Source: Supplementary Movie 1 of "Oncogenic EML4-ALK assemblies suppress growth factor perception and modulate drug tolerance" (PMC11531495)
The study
The authors use light-controlled signalling probes and live imaging to ask how EML4-ALK, known to form protein assemblies in the cytoplasm, interacts with signalling from growth factor receptors at the cell surface, such as EGFR, and with ALK-inhibiting drugs.

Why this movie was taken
GRB2 is an adapter protein used by both EML4-ALK and EGFR. Human lung epithelial Beas2B cells carry GRB2 tagged with mNeonGreen2 at its own gene; this is the only signal shown, in greyscale. Cells were transiently transfected with EML4-ALK (variant 1), so only some express it; arrows mark cells with (EML4-ALK+) and without (EML4-ALK-) it. Cells were serum-starved, then given EGF (50 ng/mL). Single panel, spinning-disk confocal, 40x oil objective; the methods give one image every 30 s. The film opens with a title card, is looped, and its last frame reads +EGF 5 min. The scale bar length is not stated.

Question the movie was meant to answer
Where is GRB2 in the cells before and after EGF, and does this differ between cells with and without EML4-ALK?

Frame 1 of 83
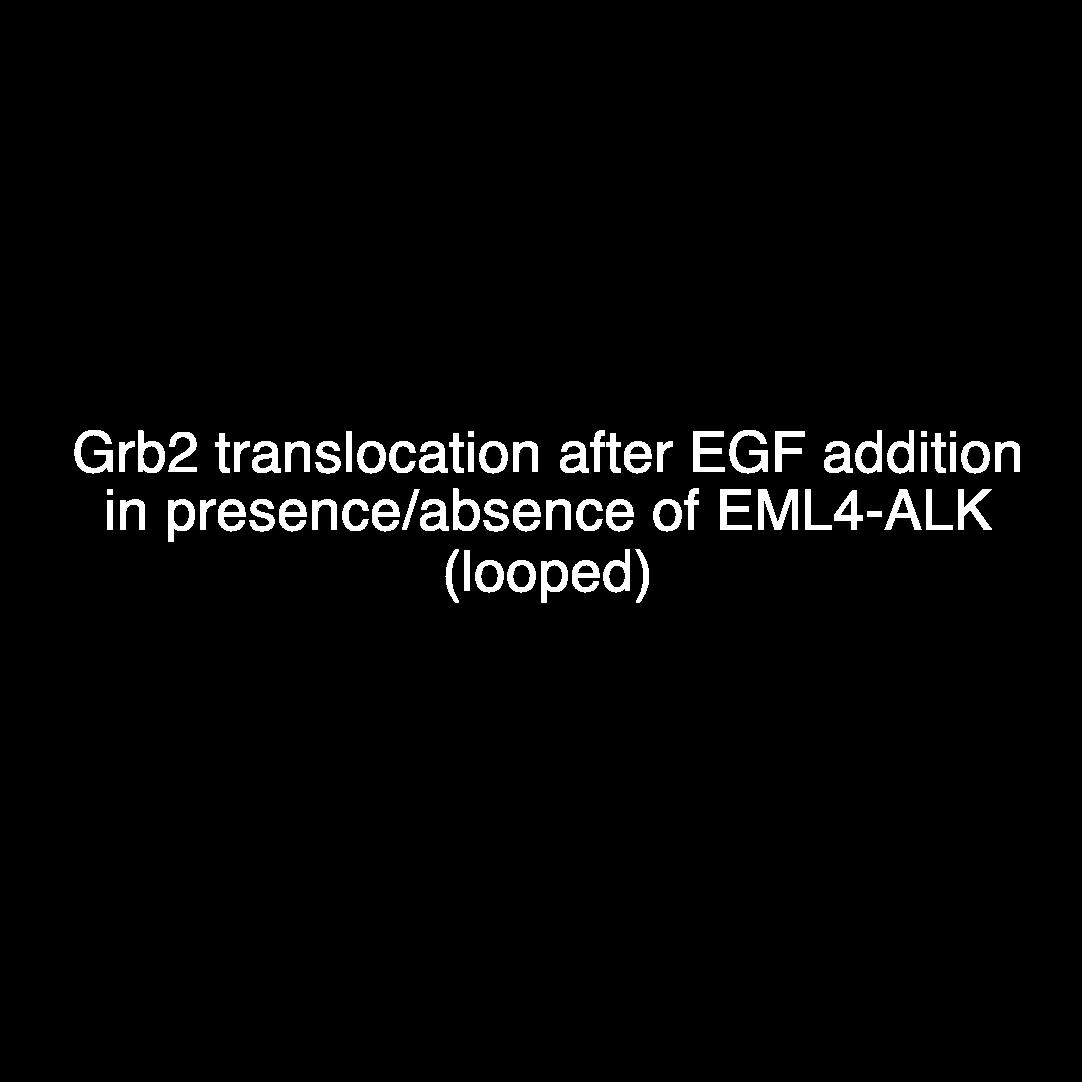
The system is a competition for one shared adapter inside human lung epithelial Beas2B cells. GRB2 is a small cytosolic protein whose SH2 domain binds phosphotyrosines and whose SH3 domains carry partners such as SOS, which activates RAS and so drives ERK signalling. From other work, GRB2 in a resting cell is largely diffuse. When EGF binds EGFR, the receptor phosphorylates its own tail, and GRB2 docks there within a minute or so, first at the plasma membrane and later on endosomes carrying internalised receptor.

EML4-ALK gives GRB2 a second place to bind. The EML4 part oligomerises the fusion, which keeps the ALK kinase active without ligand and builds cytoplasmic assemblies that can recruit GRB2. Because GRB2 is tagged at its own gene, the mNeonGreen2 signal should follow the natural, limited pool. Mixed transfection puts cells with and without the fusion under the same EGF dose, and starvation lowers background receptor activity. If assemblies hold much of the GRB2, less may reach EGFR; if they hold little, or exchange it quickly, both cell types should respond alike.

No cells are visible yet: this frame is only the title card, so it says nothing about where GRB2 starts. It does announce a looped sequence, so a later return to the unstimulated pattern may be a replay, not recovery.

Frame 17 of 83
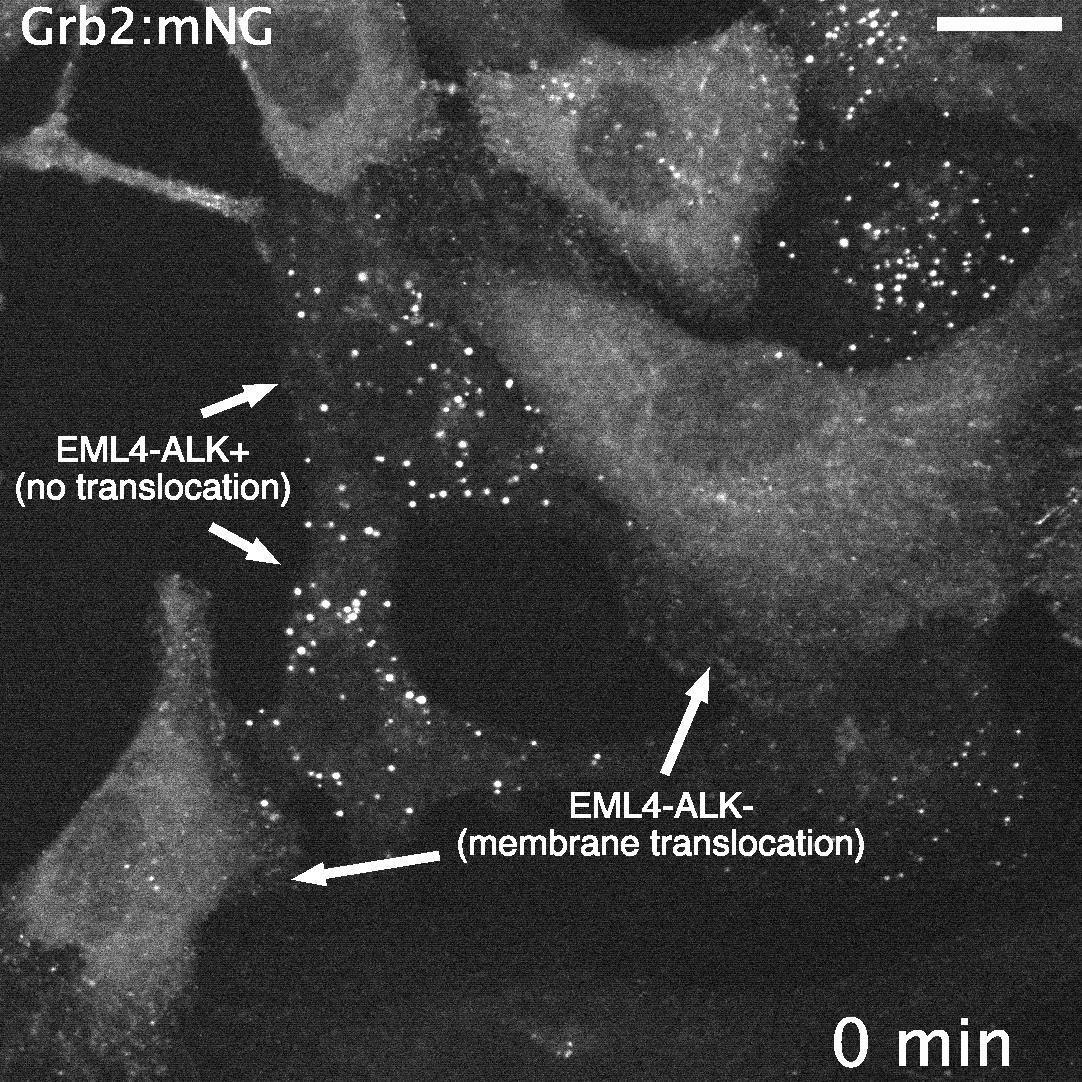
Before EGF, the fusion has already redistributed GRB2. In the cells marked EML4-ALK+, GRB2 sits in dozens of compact, roughly round cytoplasmic puncta, and little diffuse signal is left between them. In the marked EML4-ALK- cells it fills the cytoplasm almost evenly, as expected for an adapter with few phosphotyrosines to bind after starvation. Active ALK in the oligomers probably supplies phosphotyrosine sites that concentrate GRB2, draining the free pool. Thinner cells or lower GRB2 expression could also dim the cytosol, and a still image cannot show how fast GRB2 exchanges.

An unmarked cell nearby has the same dense puncta on a dark background, so it probably expresses the fusion too. The few spots in some diffuse cells could be vesicles or low fusion expression.

The clock reads 0 min, so the labels "membrane translocation" and "no translocation" state the authors' outcome; neither response is visible yet.

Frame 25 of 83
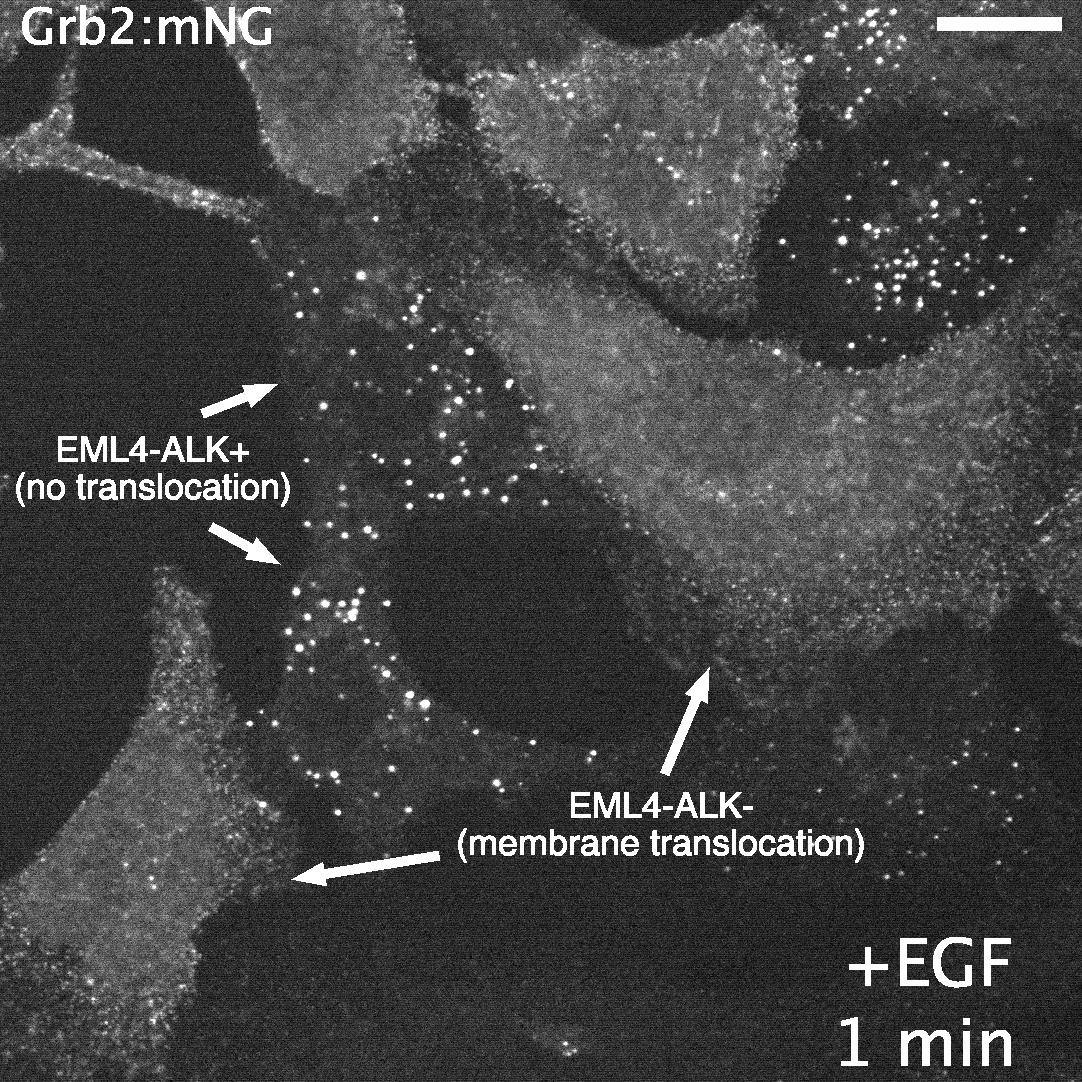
Within a minute of EGF, GRB2 in the cells without EML4-ALK has begun moving onto activated receptor. Fine spots now speckle the edges and thin margins of both marked EML4-ALK- cells and their unmarked diffuse neighbours, where the signal was nearly smooth before. The likely cause is EGFR phosphorylating its tail and GRB2's SH2 domain docking there, in receptor clusters or coated pits, and perhaps the first endocytic vesicles. The nuclei of these cells no longer stand out as darker areas, which fits loss of GRB2 from the surrounding cytosol, although a small focus shift could do the same.

The marked EML4-ALK+ cells bathe in the same EGF, yet their GRB2 stays in the same large puncta, with no comparable peripheral speckling. This supports the idea that the assemblies leave little GRB2 for the receptor. Weaker EGFR activation in these cells would look alike, since GRB2 reports docking, not receptor phosphorylation itself.

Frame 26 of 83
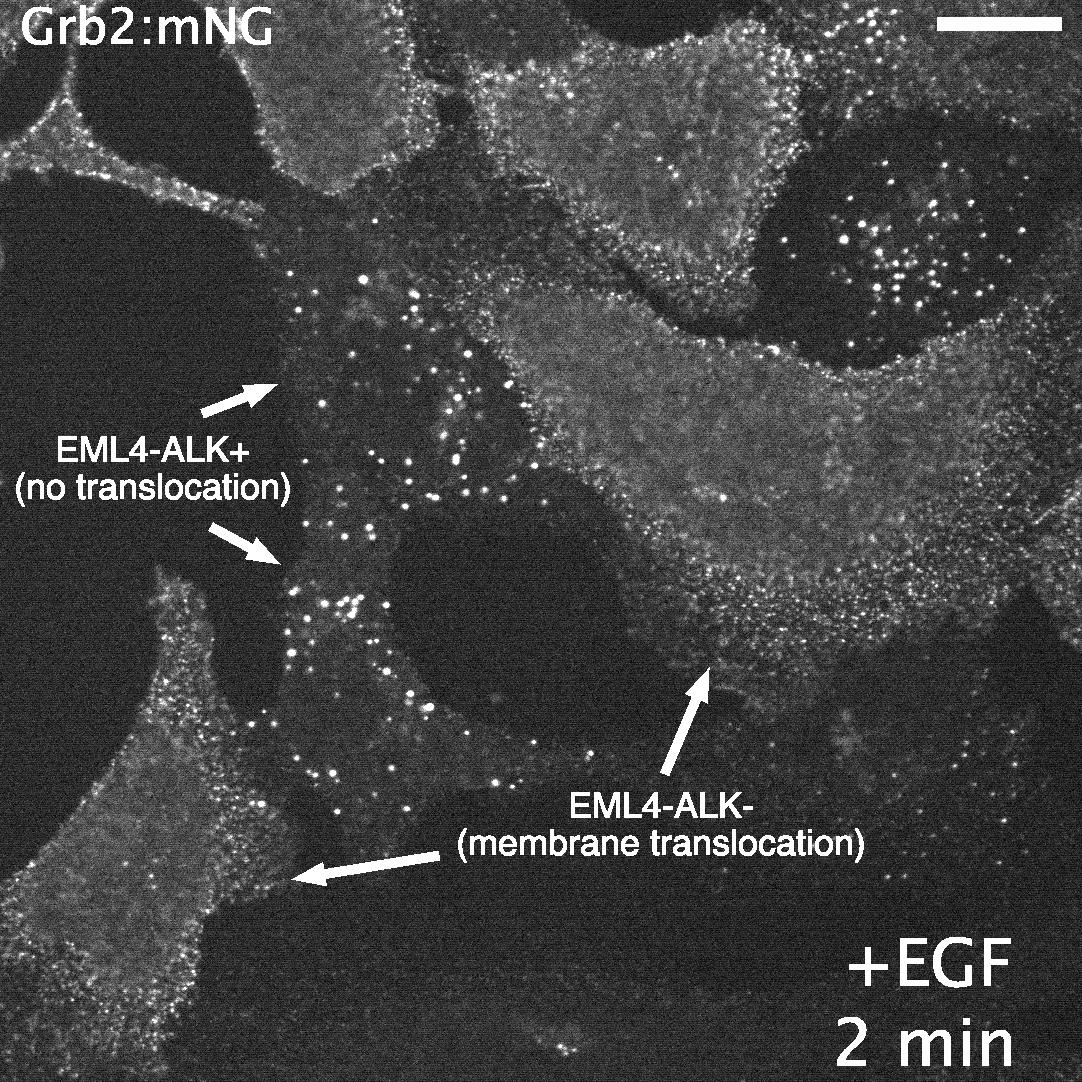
GRB2 recruitment in the cells without EML4-ALK grows steeply between 1 and 2 min, as more EGFR becomes phosphorylated and offers docking sites. The faint specks at their edges are now a dense band of brighter spots along the margins and across the thin skirts, in marked and unmarked diffuse cells alike; on the large marked cell's skirt their contrast rises by about half. The cytosol of these cells dims by roughly 15 to 30% and their nuclei by about a tenth, as expected if the free pool supplies this GRB2, although a lower focal plane adds to the cytosolic loss. The faint diffuse signal in the EML4-ALK+ cells does not fall, so bleaching is an unlikely cause. Much diffuse GRB2 remains, so the receptors have not used up the pool. The band probably marks where the optical section meets the plasma membrane, so recruitment need not be confined to the edge. Coated pits or early endosomes could form some of the spots.

In the EML4-ALK+ cells, the larger puncta keep nearly the same arrangement and no comparable band forms. EGF has therefore not visibly pulled GRB2 off the assemblies, although individual molecules could still be exchanging.

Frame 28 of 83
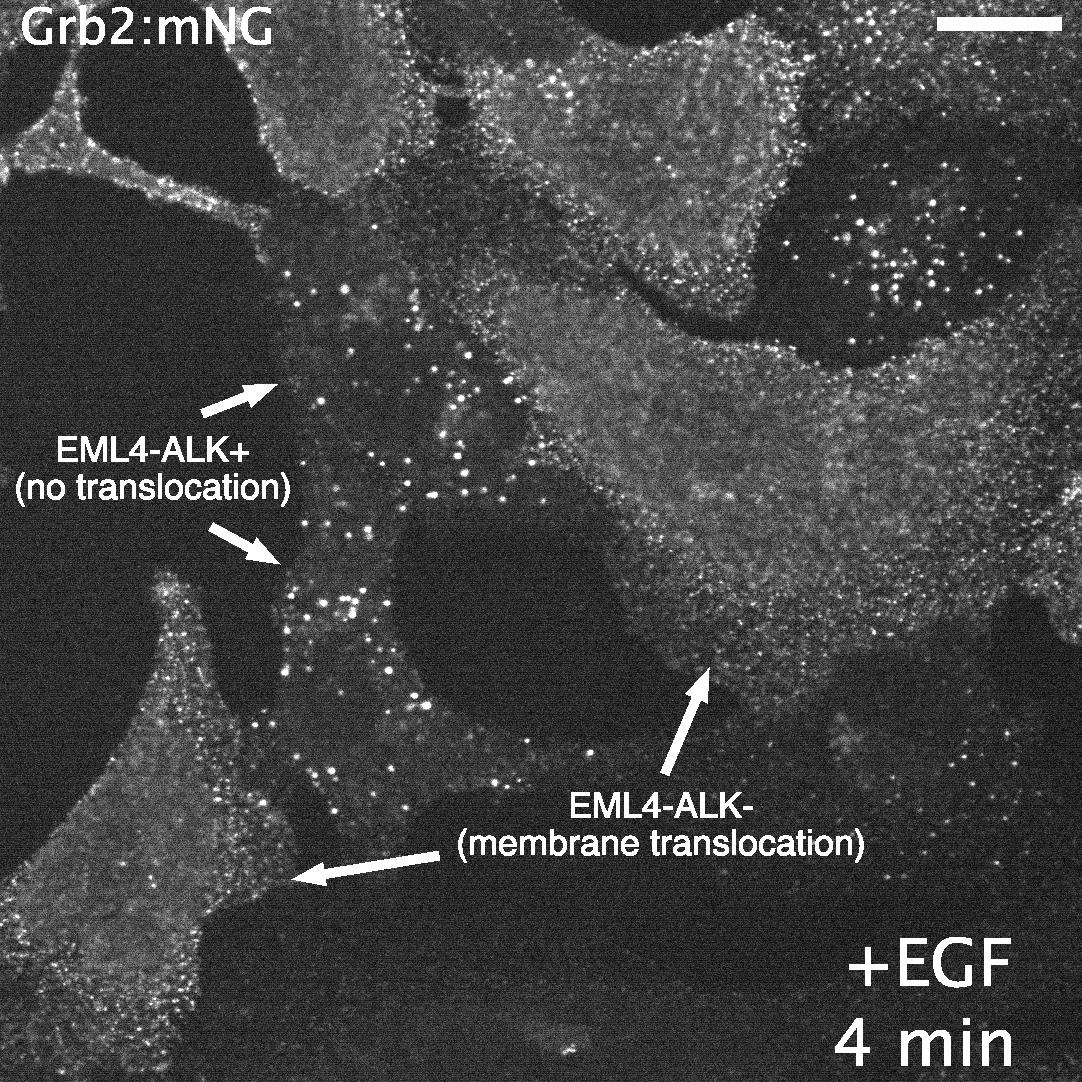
GRB2 recruitment in the cells without EML4-ALK has passed from steep growth to a plateau. The dense band on the large marked cell's lower skirt persists to 4 min with nearly the same number of spots as at 2 min; its contrast is only about a tenth lower, as cytosolic haze spreads over the inner skirt. The smaller marked cell and the diffuse neighbours also keep their bright peripheral spots. Docking therefore roughly balances release over these two minutes. In other cells EGFR starts entering early endosomes within minutes of EGF, with GRB2 still attached, so some spots may be vesicles, but no spot can be followed from edge to interior here. A slightly changed focal plane or cell shape could account for the haze.

In the EML4-ALK+ cells the puncta shift only slightly and no band forms, although the lower cell pushes out a small, faint lobe with a few weak GRB2 specks, possibly a ruffle. Four minutes is well beyond the neighbours' onset, so a mere one- or two-minute delay no longer explains the difference.

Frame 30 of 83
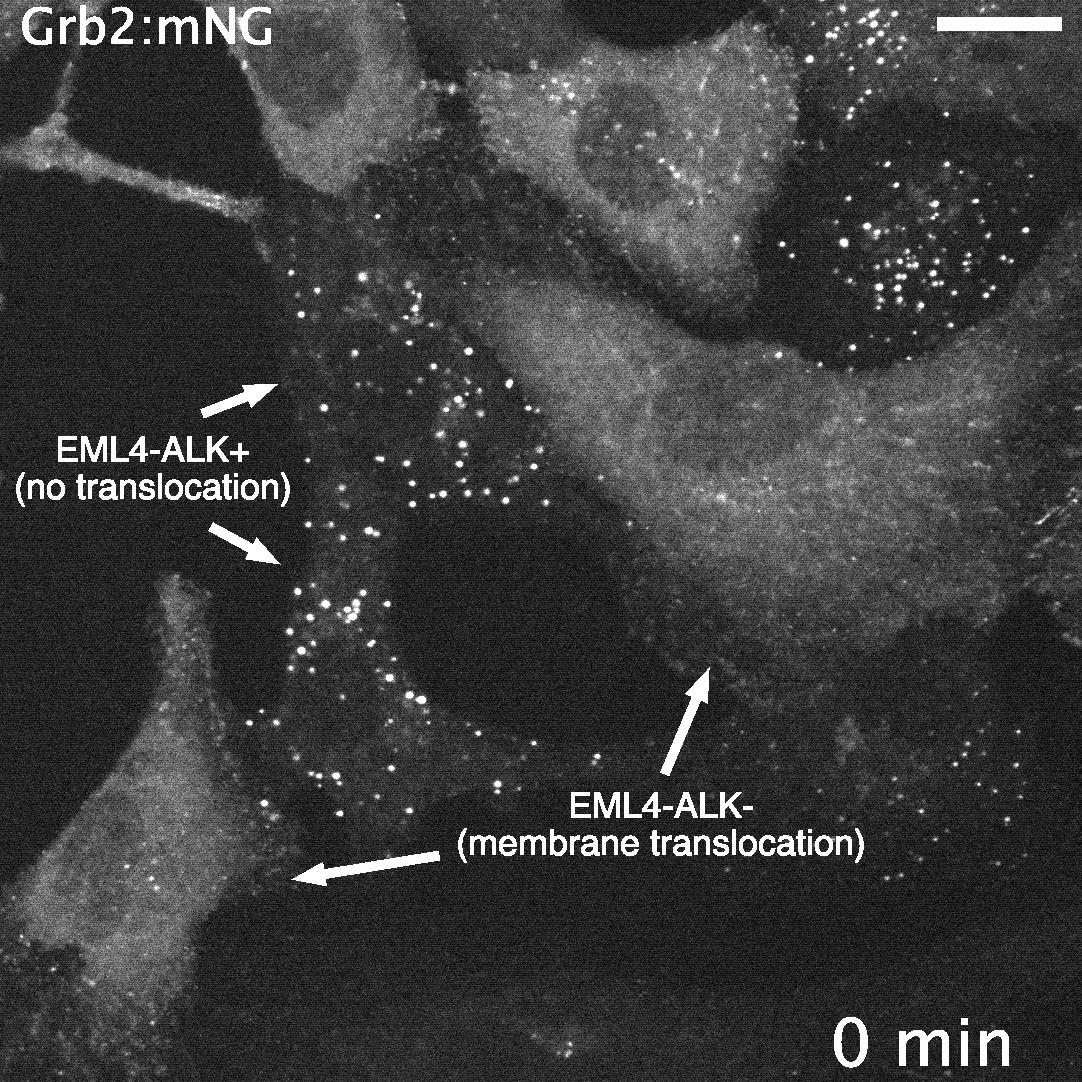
GRB2 docking in the cells without EML4-ALK is sustained to 5 min, the last time point: fine spots still line their margins and skirts, somewhat dimmer than at 4 min. EGFR therefore probably remains phosphorylated over this period, at the surface or in early endosomes. The smooth cytoplasm then reappears because the film has looped to 0 min, before EGF; GRB2 has not been released.

Set side by side, these two end points show that EGF turned part of a diffuse pool into many small peripheral sites in EML4-ALK- cells. Diffuse GRB2 in their nuclei and cytosol is about 20 to 35% lower at 5 min than at 0 min, while the faint diffuse signal in the EML4-ALK+ cells barely changes. Docking, not bleaching, therefore probably drew down the free pool. The nuclei are at least partly distinct again at 5 min, so the earlier loss of their contrast was largely a focus shift on top of this depletion.

In the marked EML4-ALK+ cells, nearly all the large puncta persist in much the same arrangement, with no matching edge band. They are about a quarter dimmer at 5 min than at 0 min, which could mean some GRB2 loss, bleaching of slowly exchanging GRB2 or a focus change.

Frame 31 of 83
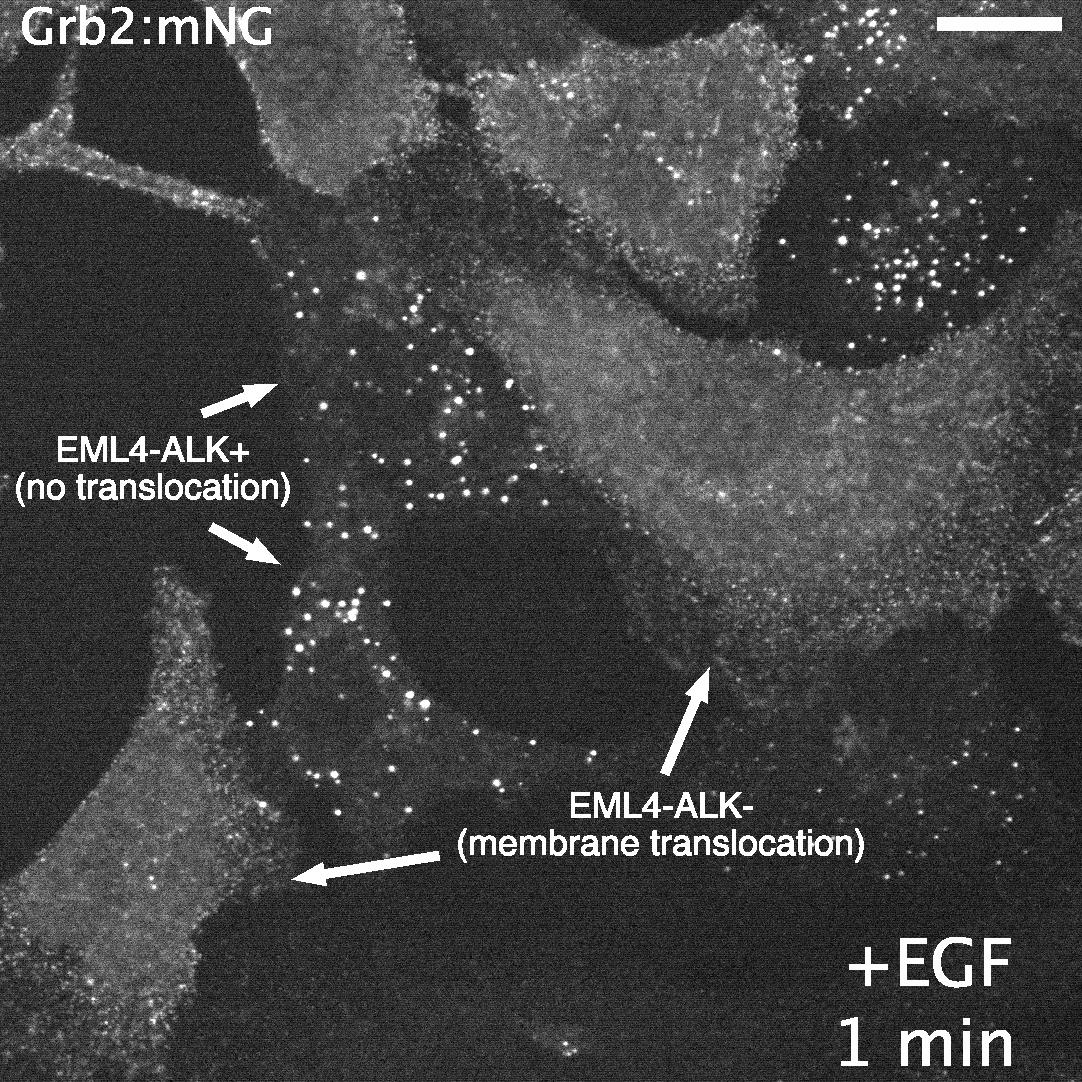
This is the replayed first minute, so it shows the same EGF response again, not a second one. GRB2 in the cells without EML4-ALK goes from nearly smooth to finely spotted, and the spots cover the large marked cell's thin skirt as well as its rim, as expected if receptor is activated over the whole exposed membrane. They are already numerous at 1 min, though still faint, so docking begins quickly at many sites.

A dim, unmarked cell beside that skirt offers a useful comparison. It holds small, scattered GRB2 puncta, probably from the fusion, and these keep their arrangement and sharpness with little new speckling around them. A focus shift alone is therefore unlikely to have created the neighbour's spots. This cell has little visible GRB2, however, so weak docking could go undetected. The few larger spots already in the diffuse cells also stay put, suggesting structures that do not depend on EGF.

